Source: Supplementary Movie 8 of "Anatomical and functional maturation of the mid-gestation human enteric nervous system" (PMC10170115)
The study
The authors examine the structure of the enteric nervous system in second-trimester human fetal intestine, and film pieces of intact intestine kept alive outside the body to study their motility.

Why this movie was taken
It is the drug half of a pair; Supplementary Movie 7 shows 18-week duodenum at baseline. It shows a 30 mm segment of duodenum at 18 postconceptional weeks after adding tetrodotoxin, a sodium channel blocker used to inhibit neuronal activity (1 µM in the paper's methods and figure legend; the movie legend says 100 mM). The tube is pinned at its mesenteric border in an organ bath of circulating, gassed Krebs solution at 37 °C and filmed from above with a monochrome camera. Single greyscale panel, no fluorescent marker; proximal is left, distal is right. The movie covers 10 min, played at 20x speed; recording was at 3.75 frames/s. No clock or scale bar is printed.

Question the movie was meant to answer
With neuronal activity blocked, does the segment change in diameter, and if so where, in which direction and with what timing?

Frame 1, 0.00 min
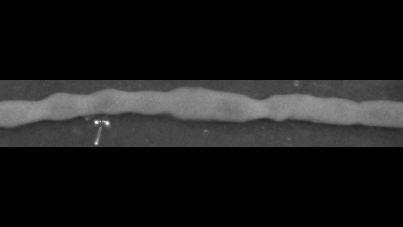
This segment of 18-week fetal duodenum is a muscular tube whose calibre is set by two smooth muscle layers: circular muscle narrows the lumen and longitudinal muscle shortens the tube. In mature gut, interstitial cells of Cajal generate slow waves that spread through electrically coupled muscle and let calcium in, while enteric neurons between and within the layers decide where and how strongly muscle contracts, through excitatory (chiefly cholinergic) and inhibitory (chiefly nitrergic) motor neurons. How far the fetal neurons already exert that control is the question. Tetrodotoxin silences sodium-channel action potentials but should spare calcium-driven muscle activity and largely spare pacemaking, so diameter changes that persist would be mainly myogenic, and those lost relative to the baseline movie would point to neurons.

With the drug already in the bath, the wall is not uniformly relaxed. The tube pinches to a distinct waist in its distal half, between a broad, full stretch proximally and another wide stretch distally; a slighter notch lies near the distal end and shallow undulations mark the proximal half. The waist is probably a ring of contracted circular muscle, but a single frame cannot separate an active, possibly moving contraction from standing tone, uneven luminal filling or a fixed kink at the pinned mesentery.

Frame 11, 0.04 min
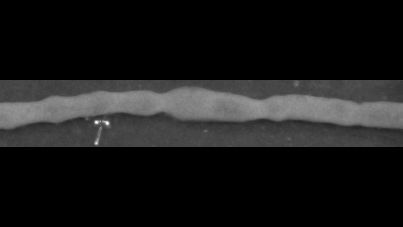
The muscle is still contracting with tetrodotoxin present: in about 2.4 seconds a new ring tightens in mid-segment, just proximal to the widest stretch. Both margins draw inward there, turning a faint shoulder into a clear neck, as expected if circular muscle is shortening locally. Proximal to it, the shallow bulges and the trough between them shift steadily toward the proximal end, and the more proximal bulge flattens. The distal waist and notch barely move, so the whole tube is not simply drifting.

That proximal shift could be a contraction wave travelling orally, or longitudinal muscle pulling the wall along; such a short interval cannot separate them. If the block is complete, this activity is probably myogenic, with calcium entering coupled muscle cells, perhaps paced by interstitial cells. The distal waist holds its position and roughly its calibre, leaving standing tone or a fixed kink as its likelier explanations for now.

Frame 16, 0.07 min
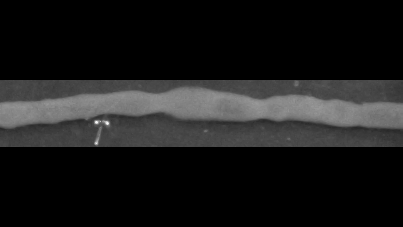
The muscle stays active under tetrodotoxin, and the movement in the proximal half now looks more like a wave travelling orally. The crest beside the mid-segment neck slides steadily toward the proximal end on both margins, and the neck's trough follows on one margin and broadens without clearly narrowing further. The older undulations ahead of it flatten into a smooth taper, so that stretch has probably let go of its local contractions. The full stretch just distal to the neck hardly moves, which argues against the whole tube sliding, though local longitudinal shortening could still contribute.

A second site also moves: between the distal waist and the end notch, one margin dips inward, leaving a small bulge beside it. The opposite margin bows outward there at the same time by roughly half as much, so this is largely sideways bending with only a slight narrowing, about 5% of the calibre. Weak circular contraction, or longitudinal muscle shortening along one side, could produce it.

Two separate sites changing together, with the waist almost unchanged between them, suggest several local myogenic foci, perhaps paced by interstitial cells, rather than one coordinated front.

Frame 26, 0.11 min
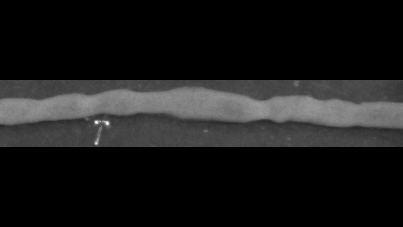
The circular muscle is still narrowing the tube in local rings under tetrodotoxin, and the narrowing now extends through the proximal half. As the crest beside the mid-segment neck keeps moving orally, the neck behind it opens into a broad, shallow saddle. The constriction ahead of the crest has slid to the pin from further distally, at close to constant depth, and the wall there tightens as it arrives. Another shallow trough follows nearer the proximal end, leaving a rounded bulge between them. Contraction ahead with relaxation behind strengthens the case for an oral wave, probably carried through coupled muscle, though longitudinal shortening may add to the shift. The smooth taper I took as muscle letting go was therefore only a brief pause.

The proximal end swings sideways, both margins together, so that is mostly bending rather than a calibre change.

The distal waist also sharpens slightly, with a paler band across it and a steeper distal shoulder. This weakens the fixed-kink reading and suggests active muscle, perhaps adding to standing tone.

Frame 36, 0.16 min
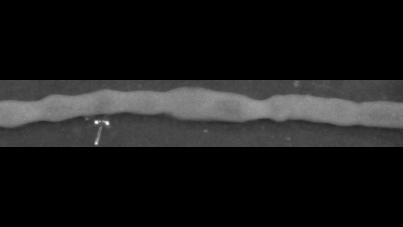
The oral wave continues under tetrodotoxin, now as a train of contractions. In the proximal half, two bulges and the constrictions around them slide together toward the proximal end, by roughly a third of the spacing between bulges in about 3 seconds, or about one tube width every 5 seconds. The constrictions travel without clearly deepening, as if circular muscle recruits ahead and releases behind.

Behind them, the broad saddle divides: a new bulge fills in, and both margins begin to notch inward beside the widest stretch, at the site where the neck formed in the first seconds. The proximal contour is back close to its starting shape, so that site probably initiates contractions repeatedly, about 9 seconds apart, through a local pacemaker (interstitial cells or muscle); two events cannot establish a rhythm. The widest stretch hardly shifts, so the whole tube is not sliding.

Distally, the one-sided dip smooths away, consistent with a brief local bend or contraction relaxing. The waist persists, its pale band extending slightly proximally, so tone there probably outlasts the passing rings. The proximal end's sideways swing remains mostly bending.

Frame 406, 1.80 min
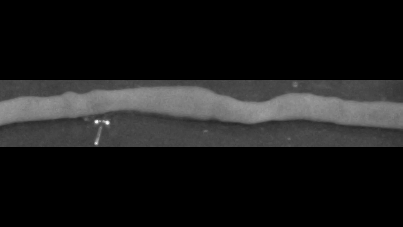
Under tetrodotoxin, the circular muscle has kept contracting for well over a minute and a half, while tone has been redistributed along the tube. The old distal waist has partly relaxed: its neck is modestly wider, while the full wall just proximal to it has narrowed. That stretch is now a longer, shallower narrowing that bows sideways, so part of its shape is bending. The fullest stretch now lies about one tube width further proximally, probably because the wall at its proximal border relaxed, the wall at its distal border took up tone, and luminal contents shifted.

This partial release argues against a fixed kink and favours slowly changing muscle tone. The wall that took up tone has also become rhythmic: a second train of rings now runs orally between the full stretch and the old waist, about as strong as the proximal train, where wall that was previously wide and almost still is now cycling. The first train still starts at the proximal border of the full stretch, now nearer the pin, and its waves run orally with a break at a bulge just proximal to the pin. The full stretch between the trains hardly pulses.

The contour nearly recurs after about 9 seconds, roughly 6–7 cycles per minute, strengthening the case for rhythmic myogenic activity, probably paced by interstitial cells. Two active stretches separated by quiet wall suggest that each has its own pacemaker.

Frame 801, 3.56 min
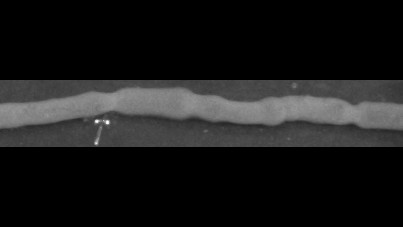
Under tetrodotoxin, the circular muscle keeps cycling at about its earlier pace while its tone becomes more sharply compartmented. A ring has now formed near the distal end, where the wall was almost straight, and cuts the calibre to roughly three-quarters of its neighbours'. It softens and tightens again over about 9 seconds without relaxing fully or travelling within the cycle, probably rhythmic contraction riding on sustained tone. The wall distal to it barely pulses.

At the old waist, the narrowest wall keeps roughly its calibre, but its distal side has opened into a rounded bulge that holds its place through the cycle. This fits partial local relaxation, with contents perhaps displaced into it. The strongest rings are now those running orally between the old waist and the full stretch.

The full stretch has kept its length but lies nearly another tube width further proximally, with clear necks at both ends. The neck by the pin moves orally and fades, then re-forms at its starting site about 9 seconds later. The case for a local myogenic pacemaker is therefore stronger, and oral travel coexists with a stationary ring. The proximal end has mainly bent sideways, with little calibre change.

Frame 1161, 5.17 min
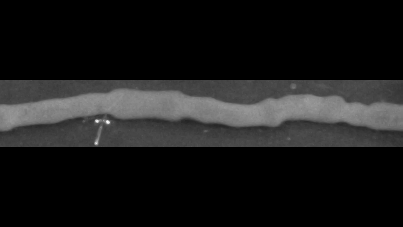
The muscle holds its rhythm, repeating a similar contour after roughly 9 to 10 seconds in mid-segment, but the distal ring has changed its behaviour. It is no longer a standing ring: about every 8.5 seconds a constriction now forms just proximal to where the ring stood, slides anally by nearly one tube width and fades as the next one forms behind it. The contraction is about as deep as before, so a fixed band of tone has probably become a short travelling wave with its own launching site. The wall beyond it still barely pulses.

This wave runs opposite to the others. Between the full stretch and the old waist, the wall narrows and pales as circular muscle probably thickens it, while a darker bulge just ahead slides orally and fades within a few seconds. The bulge probably holds displaced contents in briefly relaxed wall. Around the old waist the whole tube also swings sideways, so bending contributes there.

The full stretch has crept slightly further orally, its neck by the pin still tightening and softening. Tetrodotoxin has not visibly stopped this pattern by five minutes, supporting a myogenic rhythm; without the baseline movie, a neural contribution to its strength or coordination cannot be judged.

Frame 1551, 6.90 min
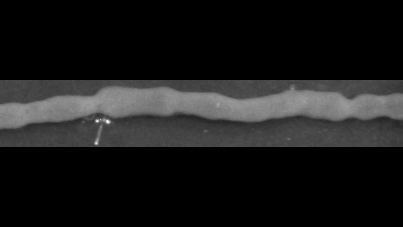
Nearly seven minutes in, the circular muscle still cycles about every 9 seconds under tetrodotoxin, and the anally running waves have spread. The end wall that barely pulsed at 5.17 min has been recruited: troughs and bulges now start at the distal ring and slide anally right out of view, a new one following each that leaves, with calibre swings of about a fifth, as large as any in the segment. The ring itself only rocks slightly, so the wall is not simply being pulled along. Around the old waist and proximal to the pin, narrowing still travels orally.

The distal ring therefore acts as a local launching site for anal waves while other sites launch oral ones. Without neural polarity, a wave probably runs away from whichever local pacemaker fires first; in chick embryo gut, contractions likewise spread both ways from preferred sites, and those sites persist in tetrodotoxin (PMC9465477).

Tone has also shifted modestly. The wall beyond the distal ring is narrower on average, while the ring, the neck by the pin and the full stretch keep roughly their calibre. The distal end has swung sideways, which is bending rather than a calibre change. The proximal train continues but is weaker than at the start, a first hint that activity there is fading.

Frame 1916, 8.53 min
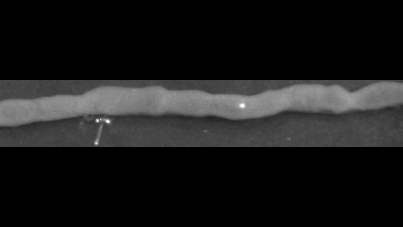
Under tetrodotoxin, the circular muscle between the full stretch and the distal end still repeats its contour about every 9 to 10 seconds at eight and a half minutes, but the proximal half is running down. The ripple proximal to the pin has fallen to about half its size at 6.90 min, and the stretch nearest the proximal end is almost still, without having closed or dilated. Rhythmic drive or muscle responsiveness there is probably failing locally, while the rest of the tube keeps going.

The clearest activity is again between the full stretch and the old waist. Both margins tighten into a neck just beyond the full stretch, which creeps a little anally, while a bulge at the old waist slides orally, then flattens within a few seconds. Contractions thus run toward each other in this stretch. The flashes there are surface glare, not a signal from the muscle. Beyond the distal ring, troughs still travel anally with calibre swings of about a fifth, supporting separate local pacemakers.

Tone has shifted too. The neck by the pin has moved orally and eased into a gentler taper, and the full stretch is slightly narrower, while the ring keeps roughly its calibre. The distal stretch has bent sideways. Regional tone therefore probably waxes and wanes over minutes while the faster, presumably myogenic, rhythm continues where it has not faded.

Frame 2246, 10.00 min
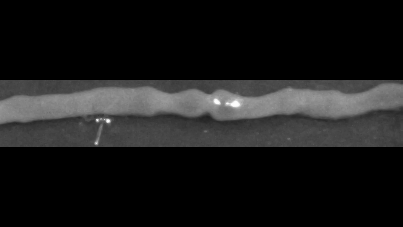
At ten minutes under tetrodotoxin, the circular muscle of the proximal half has fallen almost silent. Its ripple, obvious at the start, is now below about 3% of the calibre, and the wall stays open rather than clamped. From the full stretch distally, the rhythm continues without obvious weakening.

Between the full stretch and the old waist, a sharp ring now holds its place. At 8.53 min this wall narrowed only as oral waves passed; now it softens but never fully opens, probably because sustained tone underlies each beat. A neck begins at the distal shoulder of the full stretch and creeps anally, squeezing the bulge ahead of it against that ring. From the other side, a shallower notch moves orally and fades. Separate pacemaker sites probably launch these converging waves; they already met here at 8.53 min, but the anal one is now stronger and the meeting point lies slightly further distally.

The distal ring tightens earlier in the cycle, and its constriction then slides away anally as the mid-segment neck deepens. That timing is temporary: mid-segment cycles take about 9.7 seconds and distal ones about 8.7, so the two slip by a full cycle roughly every 85 seconds. They therefore behave as separate oscillators. Persistent rhythm in most of the tube favours myogenic drive; why the proximal half stopped is not shown, and neural modulation still requires comparison with baseline.

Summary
The fetal duodenum's circular muscle narrows the lumen in local rings, probably driven by calcium entry into coupled muscle cells and perhaps paced by interstitial cells. With tetrodotoxin present, rings recur every 8 to 10 s (roughly 6–8 cycles per minute) at one site or another throughout. At the start one train runs orally through the proximal half. From about 0.5 min a second oral train appears between the full stretch and the old waist, which partly releases by 1.80 min. A distal ring forms just after 2 min, stands in place at 3.56 min, and from about 5 min launches waves that travel anally, recruiting the quiet end wall by about 6.5 min.

The proximal train weakens and is nearly silent by 9–10 min. Meanwhile the full, almost still stretch shifts orally by about three tube widths. Average calibre along the segment stays within about 1%, so tone is redistributed rather than lost. The late, large kymograph shift is mostly sideways bending of the distal end, with some narrowing.

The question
Yes, diameter still changes, so the movie answers this part clearly. Both margins draw inward proximal to the full stretch (until it falls quiet), between it and the old waist, and at and beyond the distal ring. Swings reach about a fifth of the calibre. Waves move orally in the proximal and middle stretches and anally beyond the distal ring; from about 6.5 min a short anal wave also leaves the full stretch and meets the oral one. They advance about one tube width in 5 s.

What this says about neurons is answered only partly. The persistent rhythm favours myogenic drive, but the movie contains no baseline, washout or proof of block, and its stated drug concentrations conflict. It cannot show whether tetrodotoxin altered strength, frequency or coordination, or caused the proximal run-down. In the companion 14-week movies, duodenum without drug also shows trains in both directions, so at that age such trains do not require the drug.

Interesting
First, the sites do not share one clock. Late in the movie the middle stretch cycles every 9.7 s and the distal end every 8.7 s, so their phases drift; the middle has slowed slightly, from about 9.1 s. I am confident of the difference. Weakly coupled pacemakers could explain it: mature small intestine shows frequency plateaus separated by steps, reproduced by lowering coupling in models (PMC4740389). Cutting the segment or blocking gap junctions would show whether each piece keeps its own frequency.

Second, the borders between active and quiet wall move. The proximal train's starting site follows the full stretch orally, and the distal wave field expands anally. Drifting start sites also occur in chick embryo gut and arise in models of purely myogenic muscle without a pacemaker (PMC9465477). Whether wall slides or only its state changes is not resolved; surface markers with calcium imaging, KIT labelling and ANO1 block would test this.

Third, the proximal half falls silent without dilating much while its neighbours continue. Slow drug action, local fatigue or loss of coupling could cause it; confidence in the cause is low. A time-matched vehicle control, washout and a stretch or muscarinic challenge to the silent wall would separate these.

